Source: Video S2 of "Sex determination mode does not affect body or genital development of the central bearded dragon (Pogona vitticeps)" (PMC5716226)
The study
In this lizard, sex is set by ZZ/ZW chromosomes, but high incubation temperature can turn ZZ embryos female. The authors incubated eggs from ZW and sex-reversed ZZ mothers at 28 or 36 °C, described embryos by stage, and compared body and genital development.

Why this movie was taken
It accompanies the staging table, as one of three videos of live early embryos. It shows one unfixed stage 2 ("forelimb bud") embryo, 2 days after laying, incubated at 36 °C. Early embryos from 36 °C came from a single ZZ mother, so this one probably did too; its genotype is not given. No marker or stain is described; colours are not a reporter. Single view, apparently a camera filming a monitor: grey screen borders and a mouse pointer are visible, and the whole picture shifts between the first and last frames. Early embryos were imaged on a dissection microscope. Frame interval and scale are not stated.

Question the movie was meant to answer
What does a live embryo look like at this stage, and does any part of it move, where and how?

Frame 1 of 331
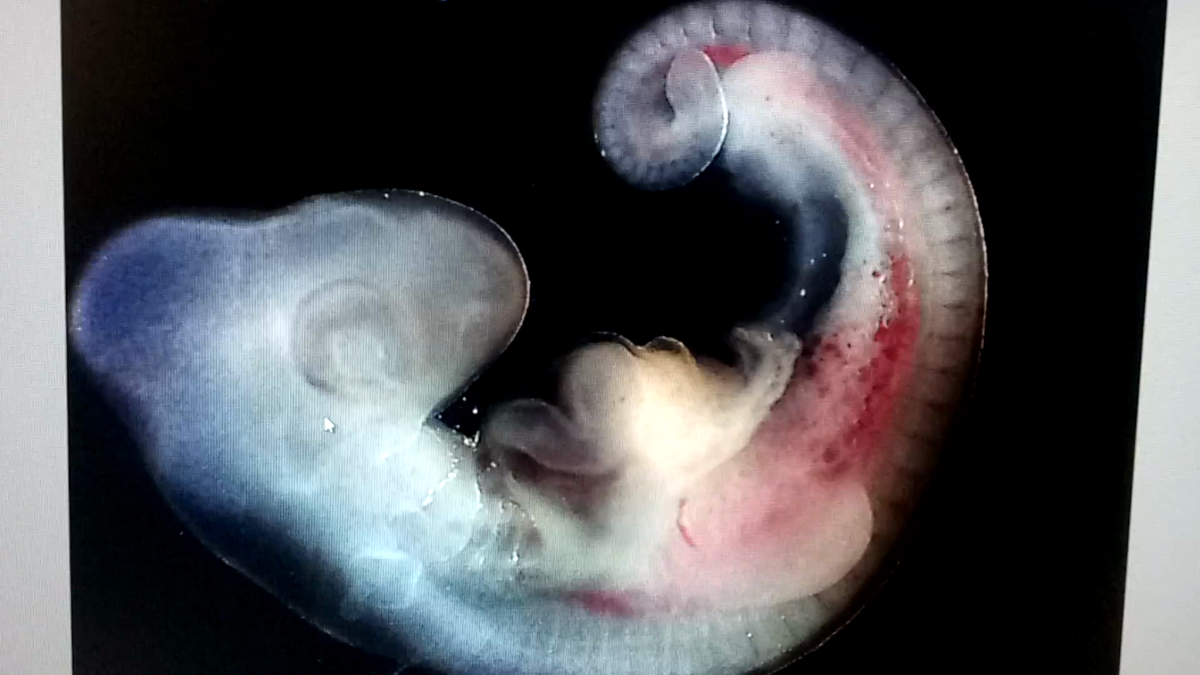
This is a whole bearded dragon embryo in early organ formation, when the heart and circulation already have to work while limbs, face and gonads are still being built. The brain has swollen into vesicles around a cup-shaped eye with little pigment, and pharyngeal arches lie beneath it. Somites, the blocks that will give rise to vertebrae and trunk muscle, repeat along the back into a coiled tail, and the forelimb is a smooth paddle without digits.

Below the arches hangs the looped heart. A translucent limb next to the arches is probably the outflow side, and it bends at a cleft into a greyer, rounded lobe that is probably ventricle. The very opaque cream mass between that lobe and the flank is probably not heart; liver or body-wall tissue is likelier. Haemoglobin marks blood without any stain. It darkens a space on the dorsal side of the loop, probably the atrium, and it fills a long tract beneath the somites, probably dorsal vessels, and a patchy area of the flank. The patchiness may reflect pooling or leakage after dissection.

In lizards blood runs from the sinus venosus through atrium, atrioventricular canal and ventricle to a muscular outflow tract (PMC3673951), so this anatomy gives a pump its parts. The movie asks whether anything moves; a heartbeat is the likeliest candidate, but one frame cannot show it. With one embryo at 36 °C and unknown genotype, it cannot test sex reversal, and no genital anatomy can be judged here.

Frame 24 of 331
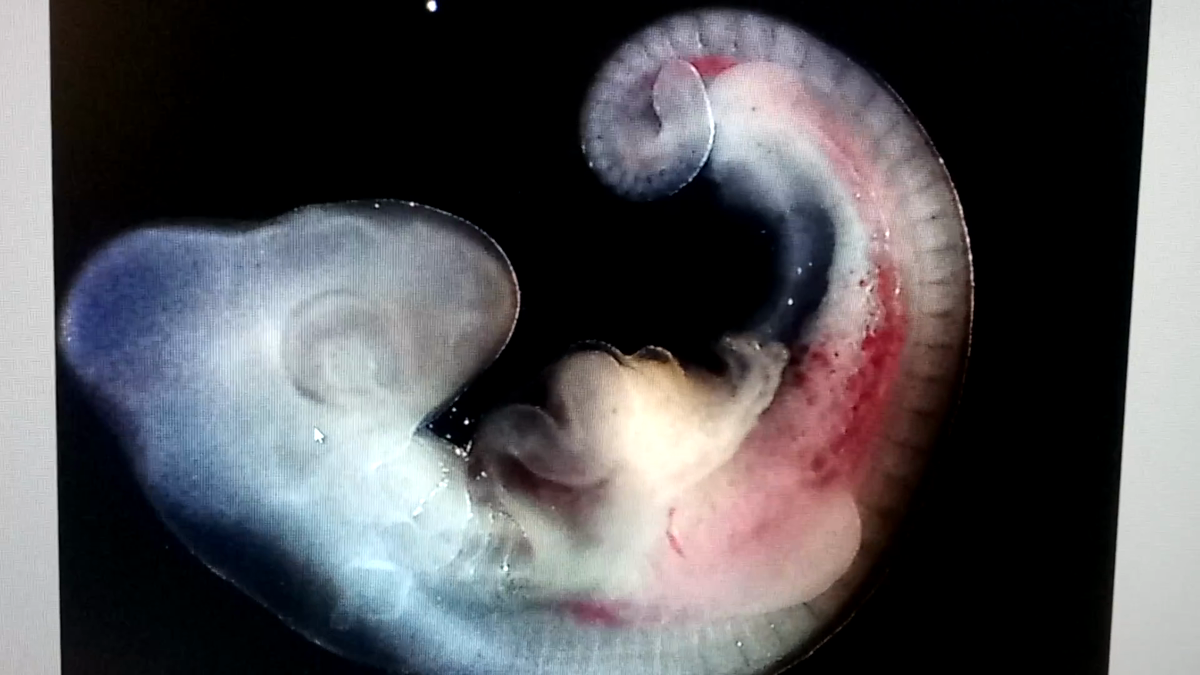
The heart is moving, and it is the only part that does. The limb of the loop next to the arches settles away from the back by just under a tenth of its own width, then holds still. Meanwhile the probable atrium on its dorsal side darkens, most of all at the arch-side end, as expected if returning red cells collect there while the heart muscle is relaxed. In the last few frames the flank-side end of that blood space pales again, as it would if the atrium had begun to push blood forward. The limb itself does not swell; it changes position, so the changing blood is mainly beneath it. This is part of a cycle and not yet a repeat, so a beat is likely but not proven.

Head, trunk, limb bud and tail show no bending or twitching; they shift together with the screen edge. In other amniotes, body movements begin only once trunk muscle can contract, whereas the heart beats earlier. The dark spots and red patches on the flank keep their places relative to the somites, which favours pooled or leaked blood over visible flow, though flow in deeper vessels could be hidden.

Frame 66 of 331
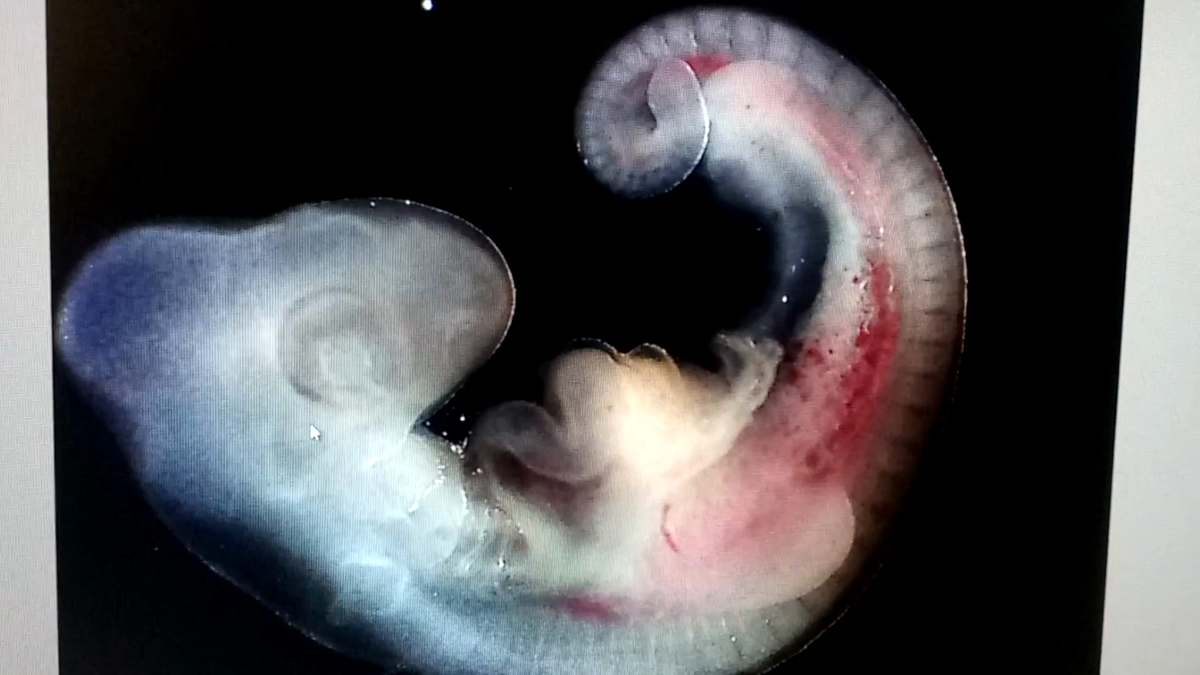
The heart has beaten once. Around frame 29 the looped heart swings quickly toward the back, by about a sixth of the width of its arch-side limb, and the cleft between that limb and the ventricle-like lobe shifts toward the arches. Just before this the flank-side end of the probable atrium was at its palest; as the loop swings, the arch-side end pales too. Atrial muscle passing its blood into the loop would give that order, although the moving wall also covers part of the blood. The loop then returns slowly over some 25 frames, the atrial space darkens again, and by frame 66 the heart is back in the resting posture it had before the beat.

A fast swing with a slow return is what active contraction followed by relaxation gives, and neither focus nor picture drift would move the loop alone.

The flank blood does not travel: the same dark spots and streaks keep their spacing against the somites, so pooled or leaked blood remains the better explanation. The short vessel-like streak beside the limb bud does not change with the beat. Head, limb bud, trunk and tail still show no movement of their own, which points to local heart activity rather than body-muscle twitching.

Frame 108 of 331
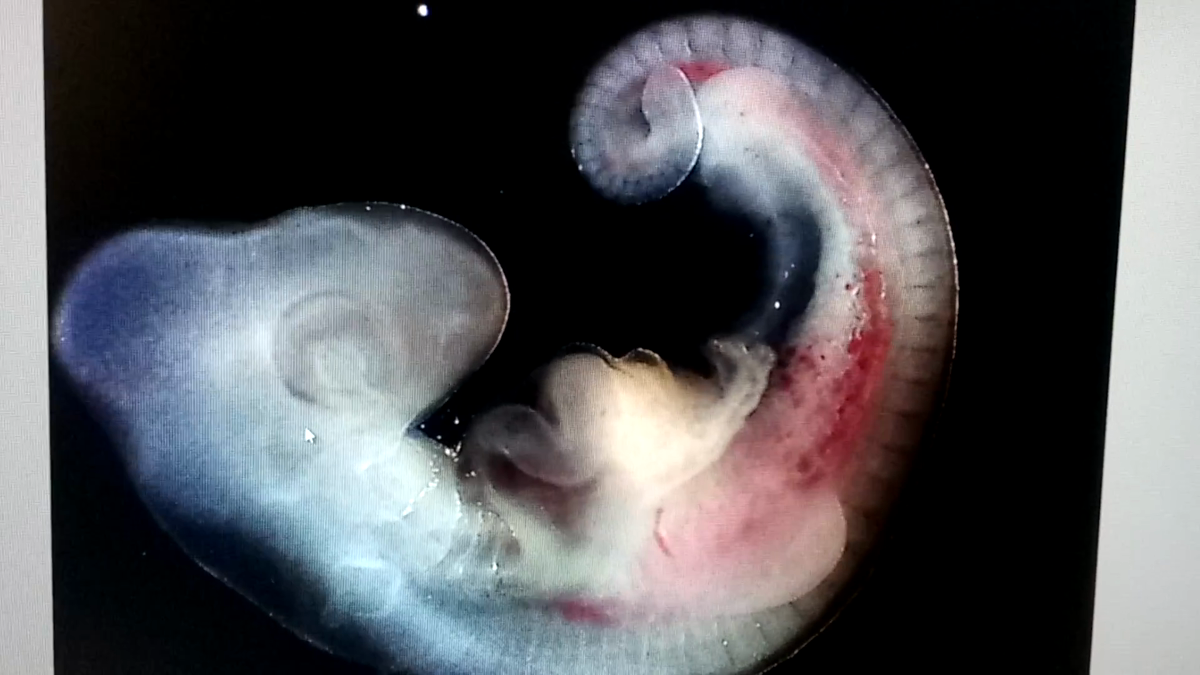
The heart beats a second time, so this is a rhythm. Around frame 76, 47 frames after the first beat, the loop again swings quickly toward the back, the cleft shifts toward the arches, and the blood space dorsal to it pales from its flank-side end to its arch-side end. The return is again slow, and by frame 108 the loop has reached its resting posture with the probable atrium dark and refilling. The heart at rest now looks as it did at rest before the beat, so comparing those two moments alone would hide a whole cycle.

The repeated order suggests that the atrium empties just before the rest of the loop moves. In lizards a slow-conducting atrioventricular canal separates atrial from ventricular activity (PMC3439475), which would produce such a lag.

The short vessel-like streak beside the limb bud keeps its contrast and does not pulse. Along the trunk, somites and blood spots keep their spacing and shift together with the screen edge. That shows no body-muscle movement, and still favours pooled or leaked blood on the flank.

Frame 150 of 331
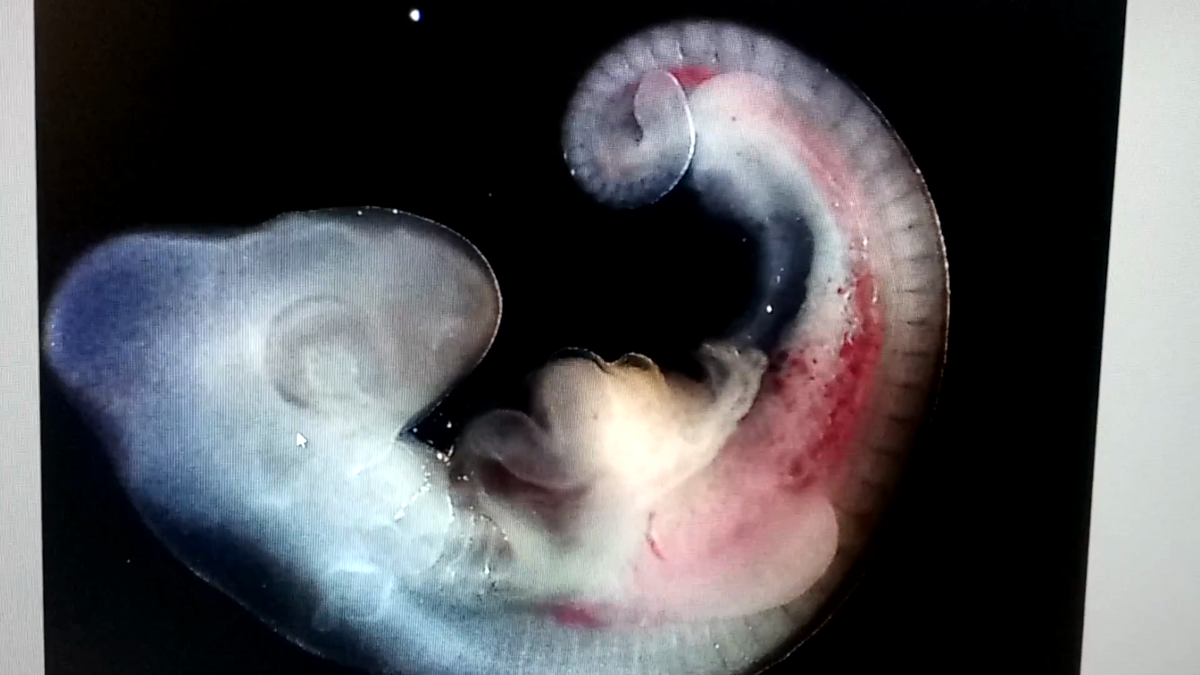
The heart completes a third beat on schedule. The loop swings toward the back around frame 122, 46 frames after the previous swing, and is at rest again by frame 150. The flank-side end of the probable atrium is palest about three frames before the loop is halfway through its swing, and the arch-side end clears as the loop moves. The distance moved is the same as before, about a sixth of the limb's width, so the beats are even in strength as well as timing.

The arch-side limb stays nearly as wide throughout; it mainly rocks as the loop works. Muscle in the hidden part of the loop may therefore be doing much of the contracting, and the visible swing cannot be turned into a volume pumped.

Along the trunk, the flank's blood spots hold their positions against the somites, and the tail coil and limb bud keep their shape as the whole picture drifts. No body-muscle movement shows, and no red cells can be seen travelling, so pumping is visible only at the heart.

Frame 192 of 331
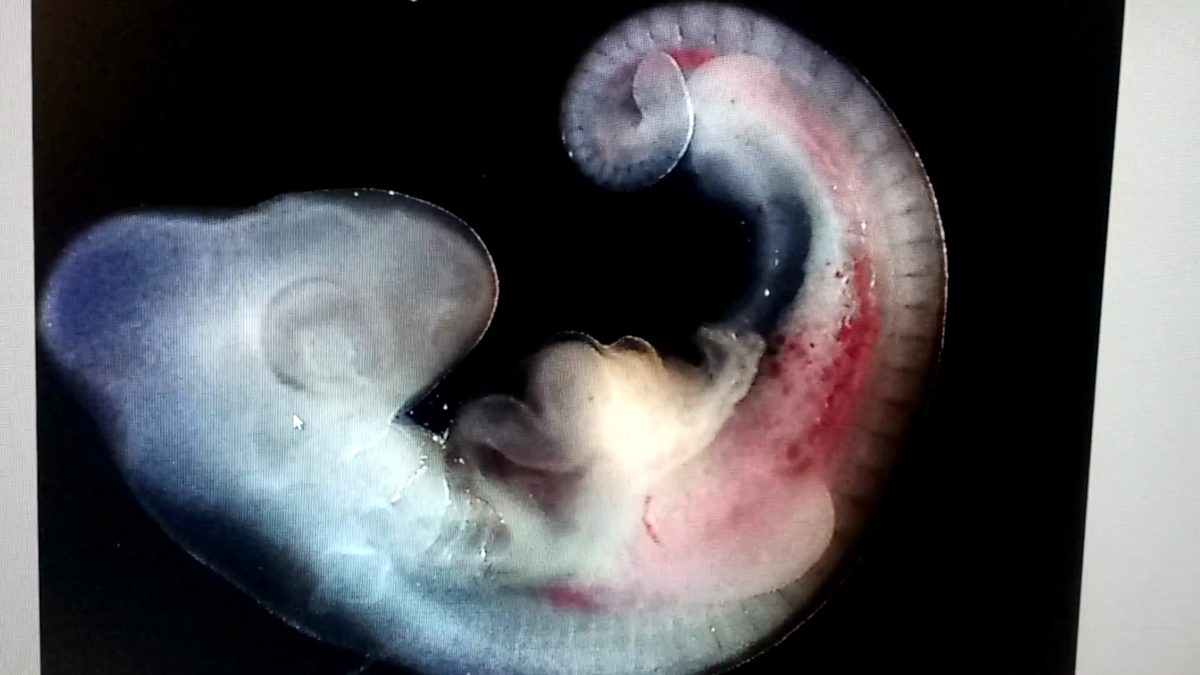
The heart makes its fourth beat, and more than the arch-side limb takes part. Around frame 170, 48 frames after the last swing, that limb swings toward the back. The ventricle-like lobe moves with it: its edge at the cleft shifts toward the arches, the notch along its free border deepens, and a small dark speck on it is carried toward the arches and back. That ties the greyer part of this lobe to the beating heart. The opaque cream mass farther toward the flank shows almost no movement, which fits liver or body-wall tissue better than heart muscle.

By frame 192 the loop is on its slow way back, with the probable atrium darkening again. The flank-side end of that chamber was again palest just before the swing, which supports an order from atrium to loop.

Limb bud, somites, tail coil and flank blood spots drift together, with no twitching or visible red-cell flow.

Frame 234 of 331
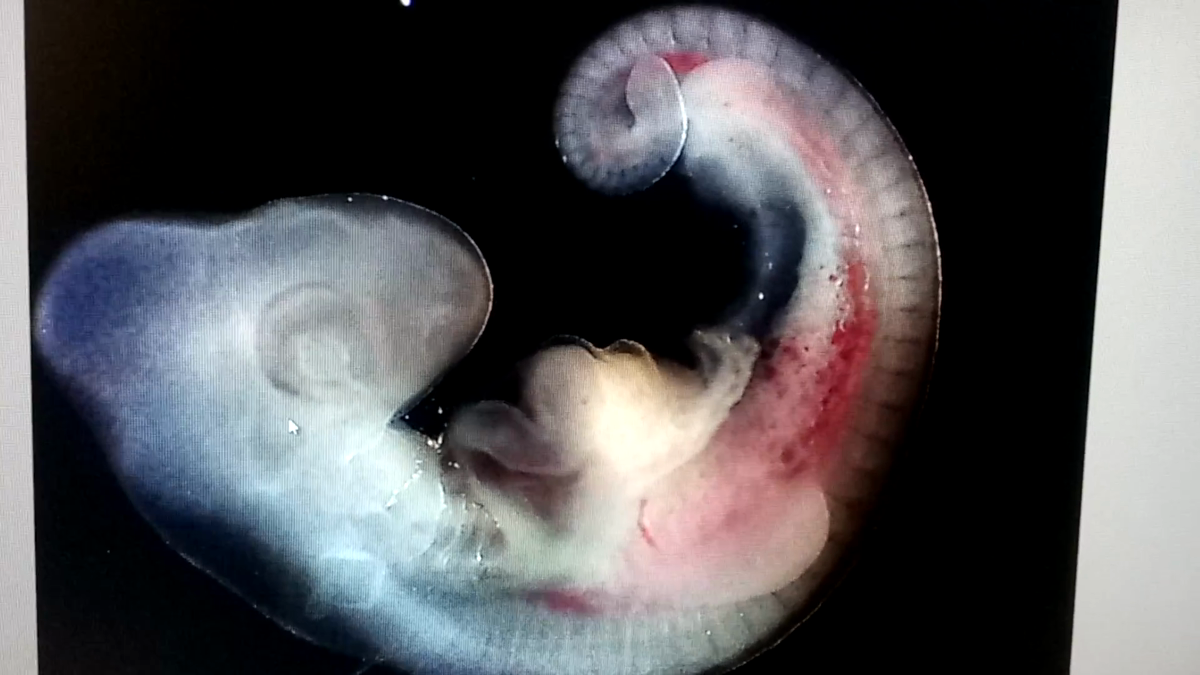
The heart makes its fifth beat, with the swing around frame 216, 46 frames after the last. It rests from about frame 200 with the probable atrium dark, the flank-side end of that chamber pales, and the loop then swings toward the back as before. For roughly 16 frames afterward the heart hardly changes and then jumps to a later part of its return. This is more likely a stall in the filmed monitor picture than a pause of the heart, because at frame 234 the loop is where its usual return would have taken it.

The short vessel-like streak beside the limb bud keeps its contrast, so it gives no sign of a pulse.

Along the trunk, blood spots and somite boundaries keep their spacing and move only with the whole picture. The heart's output is therefore not visibly moving this flank blood. Dissection may have cut the yolk-sac vessels and reduced return flow while the heart kept its rhythm; in adult lizards the pacemaker lies at the junction of sinus venosus and atrium (PMC5532247). The limb bud and tail coil show no twitching.

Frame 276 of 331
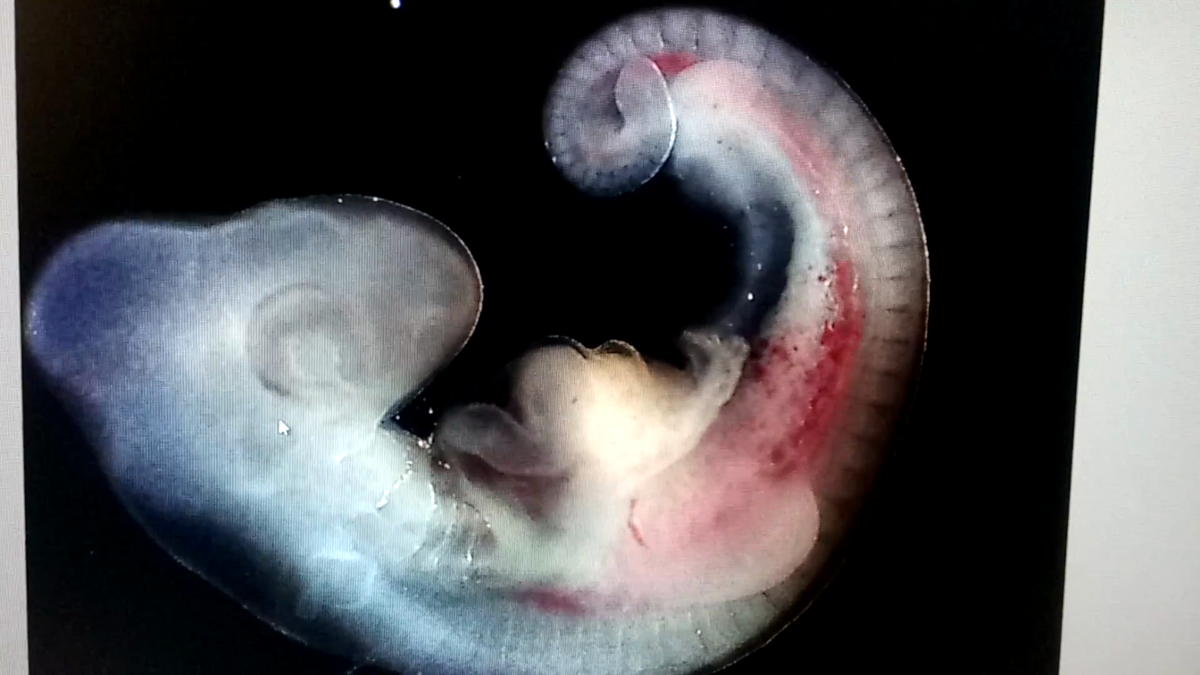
The heart makes its sixth beat. After a rest of about 20 frames with the loop settled and the probable atrium dark, the loop swings toward the back around frame 264, 48 frames after the previous swing. At frame 276 it is still displaced, with the cleft shifted toward the arches and the blood space beneath paler than at rest. The beat arriving on time after the apparent halt in the last cycle supports a stalled picture then, not a missed or delayed beat.

Six beats at 46 to 48 frames apart show a steady pacemaker. An injured or dying heart often becomes irregular or drops beats, and nothing of that kind is seen here.

The short streak beside the limb bud does not change in step with the beat. Along the trunk, blood spots and somite boundaries keep their spacing while the whole embryo drifts with the screen edge. The flank blood therefore still behaves as pooled or leaked rather than flowing, and body muscle shows no twitching.

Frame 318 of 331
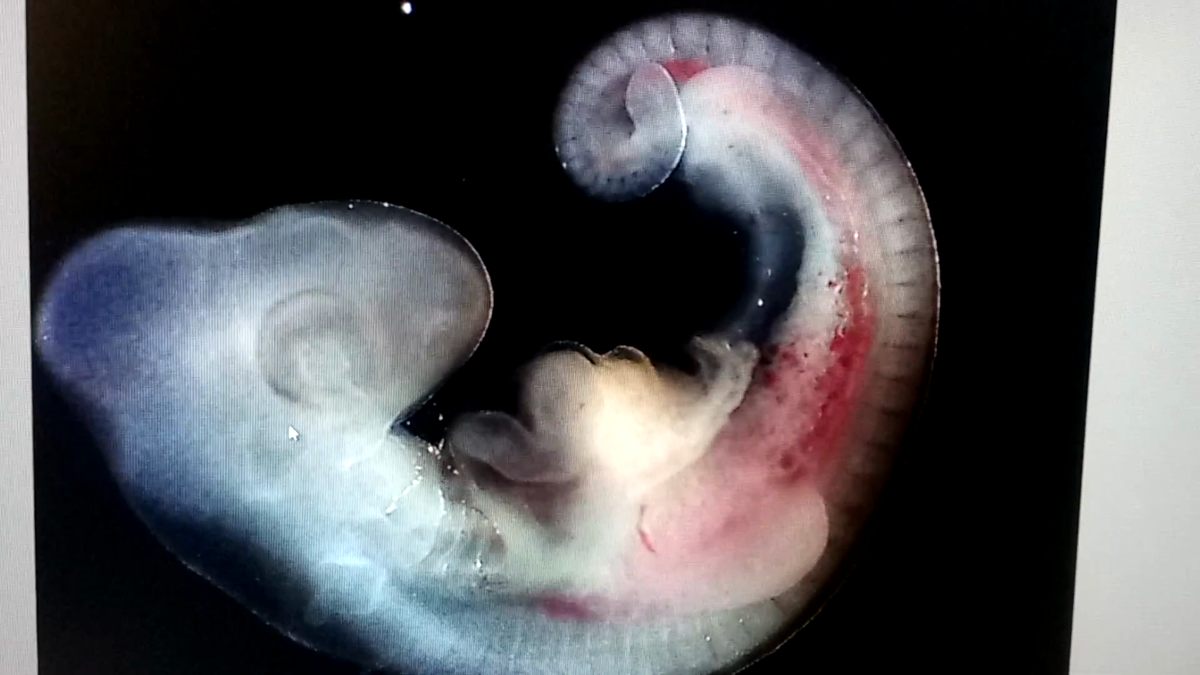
The heart makes its seventh beat. It first finishes its return and rests from about frame 291, with the arch-side end of the probable atrium darkening as blood collects. The flank-side end then pales around frame 308, and the loop swings toward the back around frame 312, 48 frames after the previous swing. At frame 318 the loop is at its farthest from rest and the blood space beneath is pale, partly because blood has probably left it and partly because the loop now covers it. The swing is as large as in the first beats, so the heart is not tiring over this recording.

The brain, eye and limb bud keep their outlines, so the movement is local to the heart. Along the trunk, the blood spots keep their spacing against the somite boundaries and merely drift with the whole picture. Neither red-cell flow nor body-muscle twitching is visible, and the short streak beside the limb bud keeps much the same length and curve.

Near the movie's end, the embryo is still except for a regular heartbeat.

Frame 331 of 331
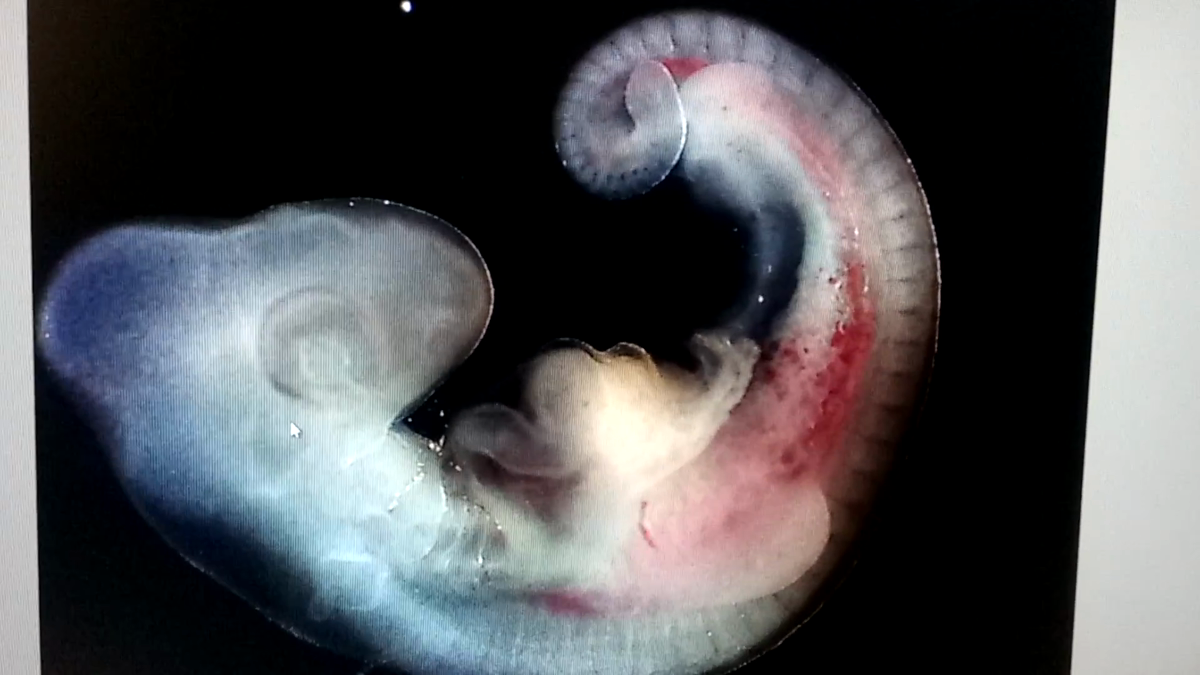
The heart is relaxing after its seventh beat as the movie ends. The loop has come part of the way back toward its resting posture, and the probable atrium dorsal to it is darkening, as expected if red cells are returning to it. This is the slow half of the cycle, and it follows the same course as after earlier beats.

Seven beats have now passed at about 47 frames each. The ventricle-like lobe takes part along with the arch-side limb, while the opaque cream mass by the flank, the ragged tissue joining it to the flank, the limb bud and the tail coil hold their shape. Flank blood keeps its place against the somites, so no circulation is visible there.

The movie therefore shows a live embryo with a regular heartbeat and no visible body movement. Because the frame interval is unknown, the rhythm cannot be turned into beats per minute, and one embryo at 36 °C cannot show an effect of temperature or genotype.

